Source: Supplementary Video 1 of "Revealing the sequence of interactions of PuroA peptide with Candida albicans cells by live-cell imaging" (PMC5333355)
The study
The authors add PuroA, a synthetic tryptophan-rich antimicrobial peptide based on a wheat protein, to living Candida albicans yeast and follow by fluorescence microscopy where it goes and how the cells respond.

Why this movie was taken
It is the two-colour experiment on peptide location. Yeast were pre-stained with SYTO 85 Orange, a cell-permeant nucleic acid dye used to mark nuclei (red), and allowed to adhere to a poly-L-lysine-coated chamber. PuroA labelled with FITC (green) was then added at 8 µg/mL, a dose chosen to slow the process to minutes. Confocal red and green channels are merged with a grey transmitted-light image (called phase contrast in the legend, DIC in the methods) in one panel. No propidium iodide is listed for this movie. Peptide injection is t = 0; the legend gives 75 min of imaging, and the methods one cycle every 30 s. No clock or scale bar is visible in the supplied frames, and many file frames are repeats.

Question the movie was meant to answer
Where is the labelled peptide relative to the yeast cells and their stained nucleic acids over time, and does cell appearance change?

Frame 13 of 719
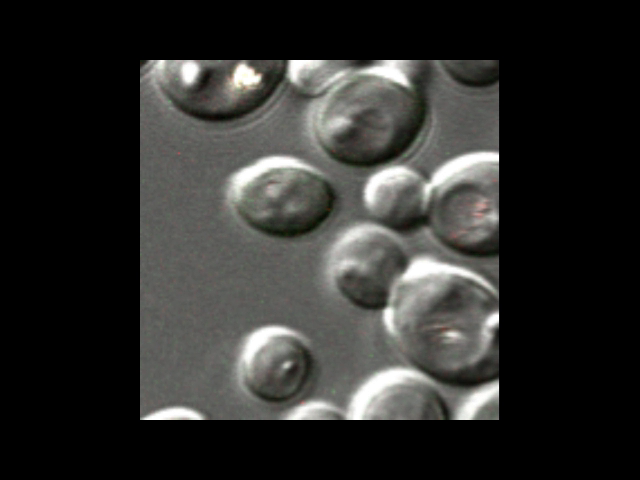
These are yeast-form *Candida albicans*, each enclosed by a glucan, chitin and mannoprotein wall over an ergosterol-containing plasma membrane. In a healthy cell that membrane holds ion gradients and turgor, while the vacuole stores ions, amino acids and polyphosphate. PuroA is cationic and tryptophan-rich. From work on similar peptides, its positive charges should draw it to the anionic cell surface and its tryptophans should insert at the membrane interface. The experiment asks whether FITC-PuroA stays there, enters, or reaches SYTO 85-stained nucleic acids.

The cells still look structurally intact: they are plump and smooth-edged, with refractile contents and round internal compartments that are probably vacuoles. One small cell abuts a larger one, probably as its bud. FITC-PuroA shows at most a trace along some cell margins, barely above noise, so binding has hardly begun and no cell has visibly filled with peptide.

SYTO 85 does not outline a clear nucleus in most cells. It appears as weak streaks within the vacuole-like compartments of two large cells, perhaps from mobile granules shifting during the laser scan; polyphosphate bodies are one possibility. One cell already contains a bright inclusion with signal in both channels, which could be autofluorescence or dye accumulation, so the overlap alone does not demonstrate peptide entry.

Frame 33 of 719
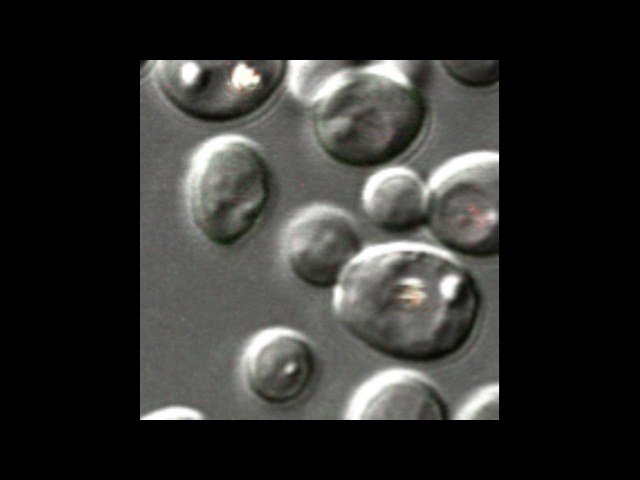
FITC-PuroA is starting to collect at the cell surface. A thin, broken outline is now easier to see on the loose oval cell and on the large cell at the top, while the cell bodies gain no clear peptide signal. This fits early binding to the wall or plasma membrane, which are too close together to separate here. The cells remain plump, with no sign of lost turgor.

In the large cell touching a smaller neighbour, a dense granule drops to one side of the vacuole-like compartment and then returns to its middle, broken into stripes as it moves during the scan. The refractile body at the compartment's margin, possibly a lipid droplet, shifts far less, so cell rolling alone is an unlikely cause. A freely moving granule in fluid vacuolar sap is more likely. Its two-channel signal still does not show peptide entry.

The oval cell turns and this pair shifts together, so some yeast are only weakly held by poly-L-lysine; peptide need not be moving them.

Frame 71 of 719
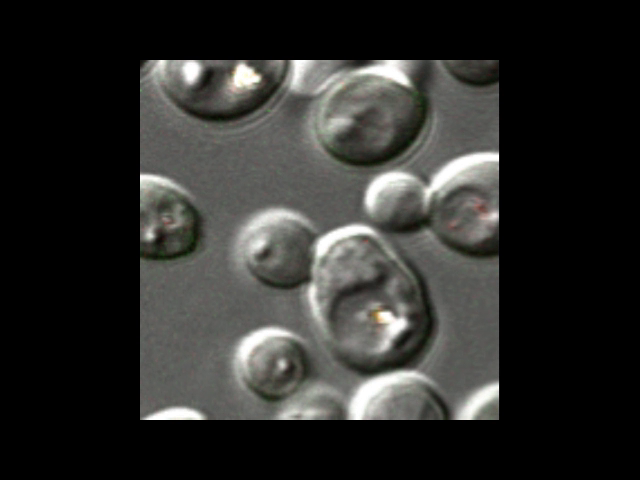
PuroA is still at the binding stage. FITC signal remains a thin, patchy line on the oval cell and the large upper cell, with no convincing gain in their interiors, while the large cell of the touching pair shows little or none. Yeast therefore differ in how much peptide they hold, perhaps through differences in wall or membrane charge, though focus could contribute at this low signal.

That paired cell rolls over, and its changed outline is a new viewing angle rather than shrinkage. It now shows granular cytoplasm beside a smooth, sharply bounded vacuole, so the vacuolar membrane appears intact. The bright granule keeps changing position within the vacuole. In the large cell beside the small round one, SYTO 85 specks also shift inside a stationary compartment, which supports mobile vacuolar particles over a fixed nucleus.

The oval cell tumbles and then drifts away from its neighbours, still carrying its peptide rim; weak adhesion and fluid flow probably explain this.

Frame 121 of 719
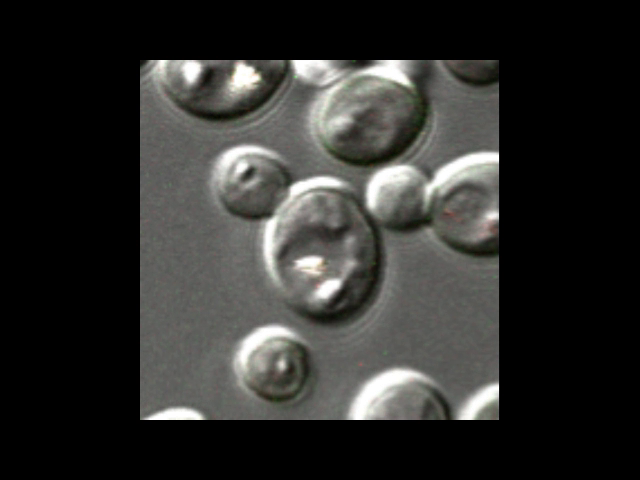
PuroA is still accumulating at the cell surface rather than flooding cells. The FITC outline of the large upper cell is slightly more continuous, and the budded cell at the side may be gaining a faint rim, but no cell interior gains clear peptide signal. Any membrane damage is therefore either absent or too small to let detectable peptide spread through the cytoplasm.

The touching pair swings back and forth, then travels toward the upper cell. Its partners stay joined at the same narrow end throughout, which suggests an unseparated mother and daughter, although simple adhesion remains possible. Their passing changes in outline come from rolling, and both end up plump.

Inside the larger partner, the bright granule crosses the vacuole and back relative to the refractile body at its margin. The vacuolar boundary stays sharp, so that compartment still appears intact and fluid. The peptide-rimmed oval cell has left the view, so its later response cannot be followed.

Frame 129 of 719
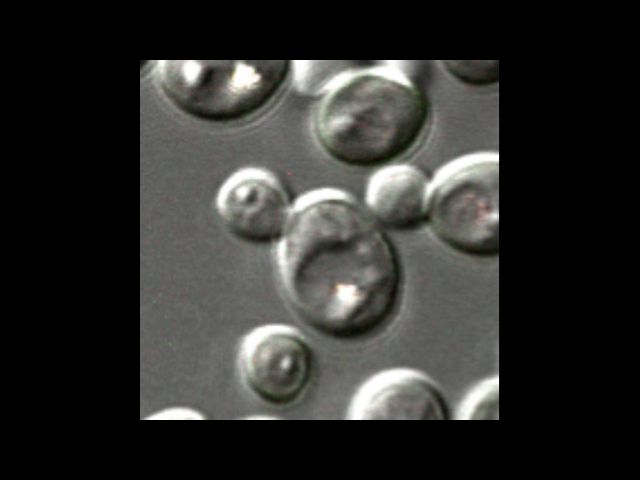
PuroA remains mainly at the yeast surface. The large upper cell keeps its thin FITC outline, and the small single cell below the pair now shows a slightly clearer rim, so binding may be spreading to more cells, although this gain is close to noise. No cell interior fills with peptide and none shrinks, so there is still no visible sign of major membrane leakage.

The touching pair shifts back away from the upper cell while firmly attached neighbours stay put, which fits weak adhesion and fluid flow. Its narrow junction holds as the smaller partner swings. In the larger partner, the bright granule now lies against the refractile body at the edge of a still sharply bounded vacuole. Rolling may contribute to this apparent contact, so it need not mean docking or fusion.

In the cell joined to the small round one, SYTO 85 specks now appear across the other side of the same compartment. That again suggests mobile vacuolar particles rather than a fixed nucleus.

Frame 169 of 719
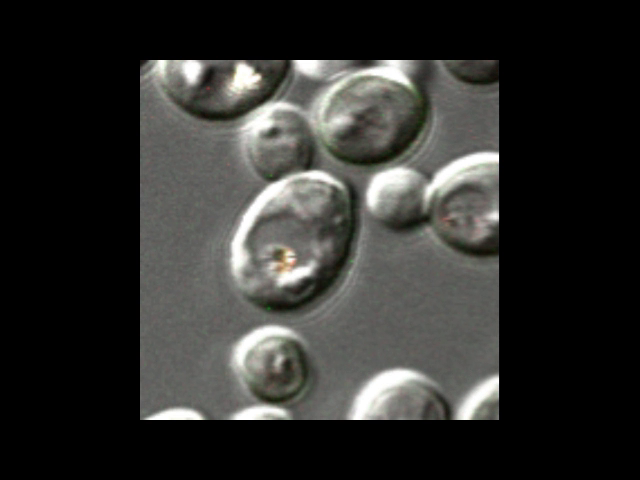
PuroA is still loading the yeast surface without flooding any cell. The large upper cell carries its FITC outline around more of its edge, and the small single cell keeps a faint rim. The larger partner of the touching pair has at most a weak trace along one side. Interiors gain no clear peptide signal and cells stay plump, so any membrane damage is too small to detect here.

In that larger partner, the bright granule leaves the refractile body, crosses to the opposite side of the vacuole and then comes back close to it. Their earlier contact was therefore not fusion or stable docking. The vacuole still has a distinct boundary, which suggests it is intact and fluid.

The pair then turns, swinging its smaller partner up between two neighbours, but the two stay in contact near the same narrow end. Firmly held cells do not move, so weak adhesion remains likely. SYTO 85 specks keep redistributing in the cell beside the small round one, still without marking a clear nucleus.

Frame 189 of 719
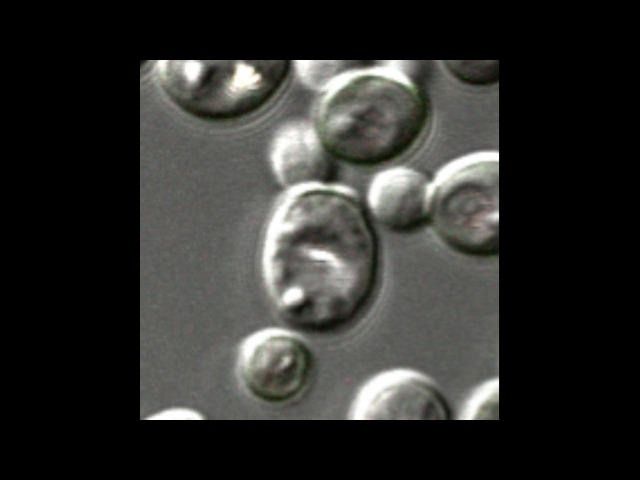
PuroA continues to build up at the yeast surface. FITC signal now follows a clearer, more continuous outline on the large upper cell and the small single cell, and a thin rim appears along the narrow end and one flank of the touching pair's larger partner. That partner had shown only a trace, so it may simply have bound peptide more slowly, although rolling has also brought a different edge into focus. No interior fills with FITC and no cell shrinks, so there is still no sign of gross leakage.

The pair swings one way and then back, and its smaller partner tips out of focus beside the upper cell while staying in contact. As the larger partner rolls, its refractile body changes sides and the compact two-channel granule gives way to a pale, stretched streak in mid-cell. That streak is probably the same granule, smeared as it moves during the scan or lying partly out of focus, so its weaker dye signal need not mean lost contents and says nothing about peptide action. A neighbouring yeast at the lower edge also leaves, again suggesting weak adhesion.

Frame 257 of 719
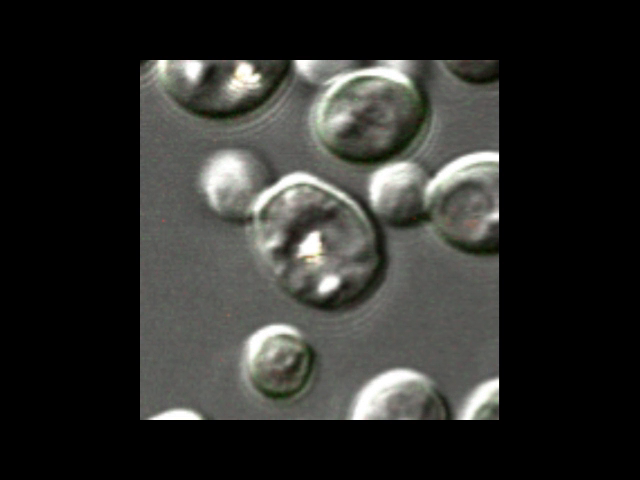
PuroA remains concentrated at the yeast surface. FITC still outlines the large upper cell and the small single cell, where it is slightly stronger along one lower margin, and a thin rim follows the narrow end and flank of the touching pair's larger partner. The small single cell also carries a weak haze inside its rim, a little under half the rim's FITC above background, with a slow SYTO 85 gain. Light from its nearby curved surface could give the FITC haze in so small a cell, so it does not prove entry. No interior fills and no cell collapses.

The streak in the larger partner rounds up into the two-channel granule again, supporting motion or focus rather than dissolution. The granule travels to the refractile body, separates, crosses the vacuole and comes partway back, probably drifting in fluid sap. Its brightness therefore need not reflect new peptide uptake.

The pair pivots, swinging the smaller partner clear of the upper cell, yet their junction holds, which favours an unseparated mother and bud. The yeast that left at the lower edge reappears and disappears again, so it was only shifting in and out of view.

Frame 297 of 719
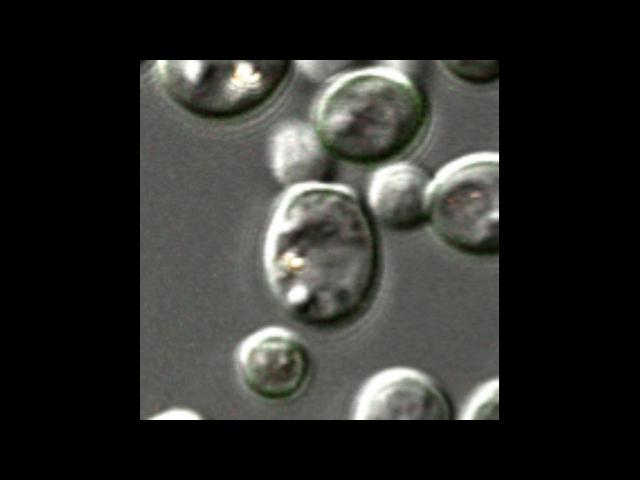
PuroA is still gathering at the yeast envelope. The large upper cell's FITC outline is somewhat stronger, with brighter patches on its flank and lower edge, and the small single cell now has a nearly complete rim. Patchiness could mean uneven binding sites, though noise contributes at this low signal. The touching pair's larger partner keeps a thin rim on its narrow end and flank. Cell interiors do not fill and cells stay plump, so the permeability barrier shows no gross failure.

In that larger partner, the two-channel granule crosses the vacuole, nears the refractile body, sweeps away and ends at the opposite side. The refractile body instead turns with the cell, staying near the end away from the junction, so it is probably held in cytoplasm outside the vacuole.

The smaller partner swings to the upper cell, partly back, then against it again; its blur prevents judging its peptide load. SYTO 85 specks still redistribute within the compartment of the cell beside the small round one.

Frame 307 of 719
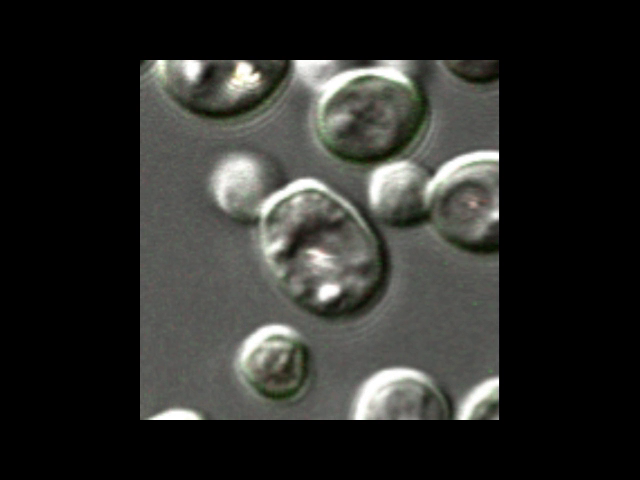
PuroA stays at the yeast envelope. FITC still outlines the large upper cell, the small single cell and the narrow end and flanks of the touching pair's larger partner, while no interior fills. The small single cell has a coarser interior and a slightly angular inner contour. This could be an early response of its peptide-coated protoplast, but slight rolling could look the same, and the cell has not clearly shrunk.

The pair turns as one body. The smaller partner swings away from the upper cell through about the same angle as the refractile body at the larger partner's far end, which fits a rigid mother-bud junction and cytoplasm that carries the refractile body along. The two-channel granule does not simply follow this turn. It shifts toward the cell's middle and appears as a paler streak, probably from motion during the scan or a focus change rather than lost contents. The vacuolar edge is less distinct here, but the new viewing angle could explain that.

SYTO 85 specks, previously spread apart in the cell beside the small round one, now lie near the centre of its still sharply bounded compartment, again suggesting mobile particles.

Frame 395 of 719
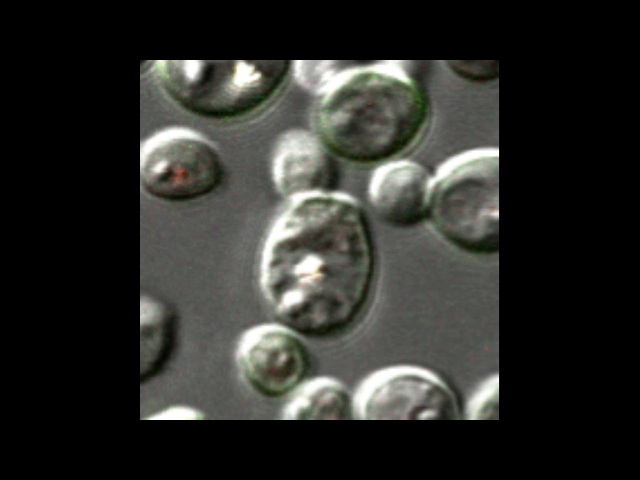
PuroA binding still strengthens at the envelope: FITC brightens modestly along the large upper cell's flank and stays as a rim on the small single cell. No interior fills and no cell collapses, so gross leakage is still not evident. The small cell's angular inner contour has become rounder, which weakens the earlier idea of a protoplast response and favours rolling.

A loose yeast, or more than one, drifts in beside the touching pair with SYTO 85 in a compact patch next to a refractile body. This is the most nucleus-like staining so far. Dye also spreads through the cell body in early views, probably cytoplasmic RNA, but less so later; tumbling, focus or a different cell could explain that. It has little FITC rim, so the dye gives no sign that peptide has reached nucleic acids.

The pair swings to the upper cell, back, then toward it again, still joined. Its granule approaches the refractile body, crosses the vacuole and returns, so the sap remains fluid.

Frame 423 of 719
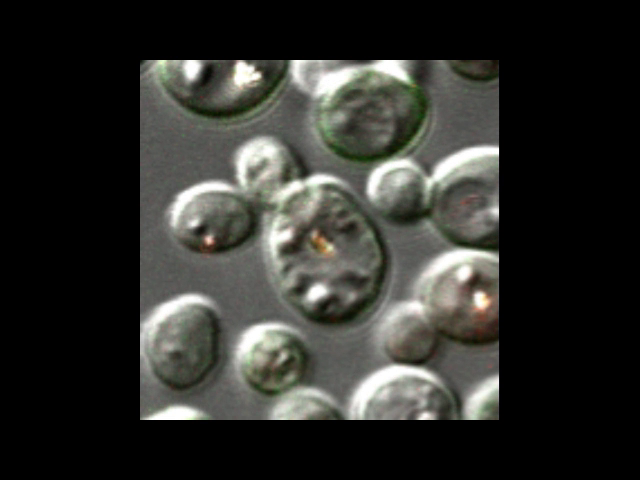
The vacuolar granule of the touching pair's larger partner stops moving. It makes a last shift toward the junction side, then by the end of the interval holds the same place and tilt while the whole cell turns. The surrounding cytoplasm also looks coarser, and the smaller partner shows lumpy contents, though better focus could contribute there. The sap may have gelled, or the granule may have stuck to the vacuolar membrane. Early peptide injury is plausible: in the authors' companion propidium iodide movie, granules in peptide-rimmed yeast keep moving until iodide enters and then halt, while FITC inside is still faint. No permeability dye is present here, so that remains an inference.

FITC itself stays mostly at the envelope. It is denser along the large upper cell's flank, and the small single cell keeps a weak haze inside its rim. No cell collapses.

More yeast arrive. A budded pair appears blurred, then sharp, so it probably settled from above. SYTO 85 is spread weakly through its larger cell around a bright inclusion, probably cytoplasmic RNA plus a dye-rich granule. The arrivals have little FITC rim. The loose oval yeast tumbles, and its SYTO 85 patch ends as a small spot near the cell edge, which weakens my nucleus-like reading and favours a mobile granule.

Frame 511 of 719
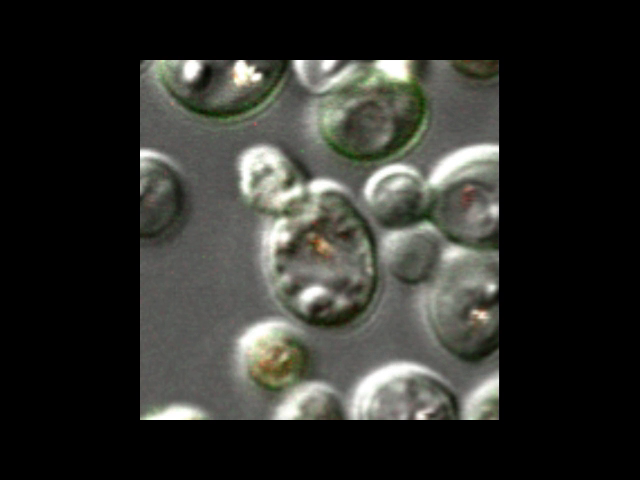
The small single cell now shows clear signal throughout its body, so its permeability barrier has probably failed. After little change at first, FITC-PuroA and SYTO 85 signals both roughly double late in the interval and become strongest at the cell's centre rather than its rim. Bound peptide may have reached a threshold that breaches the plasma membrane, letting peptide reach cytoplasmic RNA or DNA while SYTO 85 spreads from internal stores; dying-cell autofluorescence could add to both. The cell does not clearly shrink. A neighbour touching the large upper cell at the edge of view brightens in both channels over the same images, so two cells probably fail close together.

The granule in the touching pair's larger partner stays locked in place relative to its cell while the pair swings, whereas SYTO 85 specks still shift in the cell beside the small round one. Its vacuole has therefore lost its earlier mobility, yet its cytoplasm gains only a little FITC. If this marks injury, it precedes bulk peptide entry.

The large upper cell has a denser rim, yet its round vacuole is now sharply visible and less labelled than the cytoplasm around it. The loose yeast tumble past almost rimless, with no filling.

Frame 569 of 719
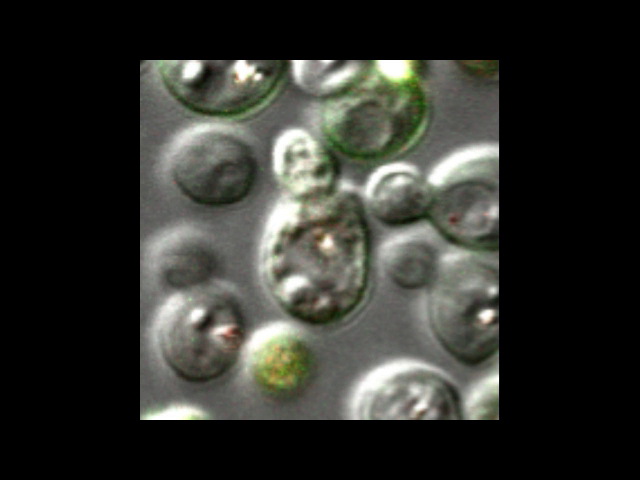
The small single cell keeps filling with PuroA: FITC rises by about two thirds across its body, while SYTO 85 rises by about a third. Peptide is probably crossing a failed plasma membrane and binding cytoplasmic targets, perhaps RNA and protein. FITC comes to match or slightly outweigh SYTO 85 because it gains faster, so there is no sign that dye is leaking out or being displaced. Internal contours fade, which fits compartment breakdown, though the cell also looks less sharply focused. It neither bursts nor clearly shrinks, so the wall still holds its shape.

The neighbour touching the large upper cell at the edge of view also brightens strongly in both channels. The large upper cell has patchy FITC in the cytoplasm around its vacuole, hinting at early entry, although glow from its rim and this neighbour could contribute; the vacuole stays dimmer and bounded. The touching pair's larger partner gains only slight FITC and SYTO 85 in its cytoplasm, and its granule remains fixed as the pair swings.

A budded pair drifts in beside the filled cell with almost no peptide rim. Its SYTO 85 haze fades as it turns, leaving dye near an inclusion, so contact with a leaky neighbour does not visibly load it.

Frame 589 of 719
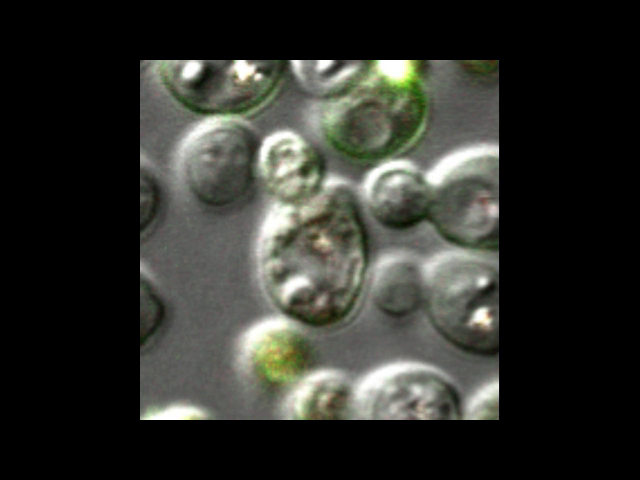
The small single cell continues to load with PuroA. FITC at its centre rises by about a sixth over these two images while SYTO 85 stays nearly level, as expected if peptide is still finding internal binding sites after most dye redistribution is over, though the cell's soft focus could alter either signal. The cell neither bursts nor visibly shrinks, and its wall probably still supports it. The neighbour at the edge of view that touches the large upper cell also keeps brightening.

The large upper cell keeps patchy FITC around a dimmer, bounded vacuole. Its cytoplasm has not filled as the small cell's did, so heavy surface loading still has not produced full entry.

The budded pair leaves the filled cell's side unfilled. Another loose yeast moves away from the touching pair, then back against its smaller partner, still almost rimless. The touching pair swings slightly with its junction intact and does not fill. The granule in its larger partner still does not move within the vacuole, so loss of mobility there has lasted well beyond a passing contact. Responses remain strongly cell-to-cell variable.

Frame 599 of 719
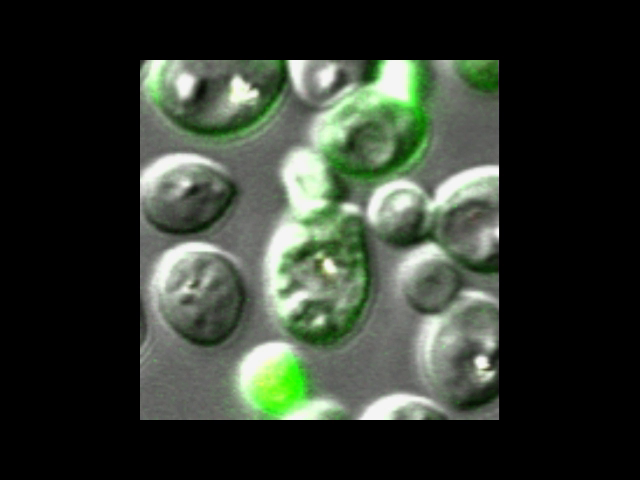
FITC-PuroA appears to jump in every labelled cell, but most of that jump comes from changed recording settings. Noise in the empty medium and the FITC of the unfilled small round cell both nearly double, while SYTO 85 signal halves even in the medium. The field also shifts by about a fifth of the upper cell's diameter, so there was probably a pause and refocus.

Against that shared near-doubling, two responses still stand out. FITC in the larger partner's granular cytoplasm rises about threefold around a paler centre that still holds the fixed two-channel granule, so some peptide has probably entered there, with the vacuole lagging behind the plasma membrane. The small single cell also exceeds the shared change and is now intensely loaded. Its drop in SYTO 85 matches the dimmer channel and does not show dye loss.

The large upper cell's rim and cytoplasm rise by only about the shared factor, so its stronger look is not evidence of new entry; its vacuole remains bounded. The smaller partner looks brighter and less structured, but refocusing prevents a firm reading. Loose yeast and several neighbours stay almost unlabelled, so cells still vary in peptide load.

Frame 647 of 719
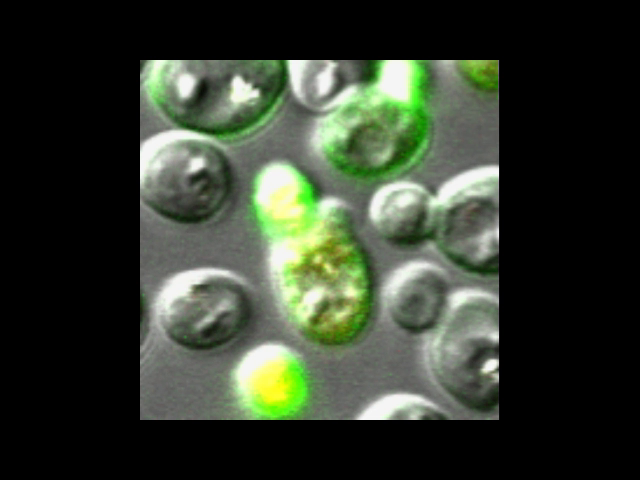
FITC-PuroA entry now advances through both members of the touching pair, and SYTO 85 signal rises with it. In the larger partner's granular cytoplasm FITC more than doubles, and SYTO 85 spreads in patches around a still paler central region. The smaller partner brightens over the same images, starting before the pair swings, and ends the brighter of the two. Their near-parallel rise does not show whether a septum already separates their cytoplasms. Recording settings look stable over these images, so this gain is more trustworthy than the preceding jump.

SYTO 85 probably spreads from internal stores onto cytoplasmic RNA as membranes fail. FITC bleed-through alone fits poorly, since the larger partner's FITC-rich margin shows less SYTO 85 than its interior, but dying-cell autofluorescence could contribute. The small single cell regains a strong SYTO 85 core inside a FITC-dominated edge, so it still holds dye. A yeast at the upper corner of the view also loads steadily in both channels.

The large upper cell gains FITC more slowly around its bounded vacuole, without filling. SYTO 85 specks keep moving in the cell beside the small round one, and loose yeast tumble past almost unlabelled, so neighbouring cell failure does not quickly load them.

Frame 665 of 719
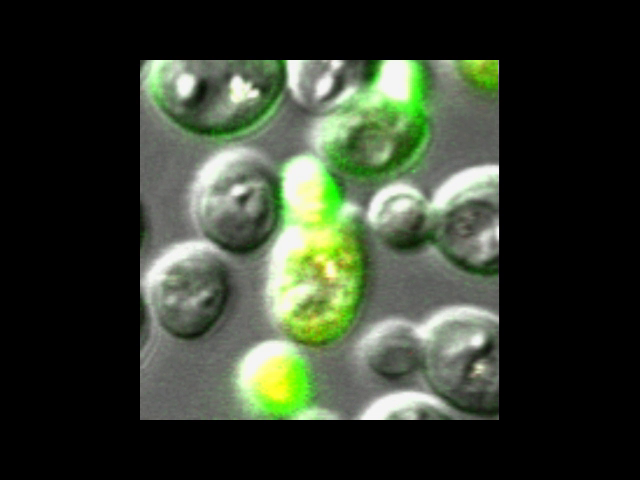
PuroA now spreads more fully through the larger partner of the touching pair. FITC rises steadily alongside SYTO 85 in its granular cytoplasm, and the paler central region narrows and loses its clear boundary: its FITC climbs from about three fifths to three quarters of the cytoplasmic level. The vacuolar membrane may be failing after the plasma membrane, although labelled cytoplasm above or below could mask an intact vacuole. The two-channel granule, already motionless long before this filling, still does not shift relative to the cell. Loss of vacuolar mobility therefore came first and the blurring of the vacuole's boundary later.

The smaller partner and the small single cell stay heavily loaded, too bright to judge further uptake. The yeast at the upper corner of the view fills further in both channels. The filled cells keep their outlines, so their walls probably still hold.

The large upper cell retains FITC around a bounded vacuole. A loose yeast settles against the smaller partner without filling, and SYTO 85 specks still move in the cell beside the small round one, so neighbours remain at different stages.

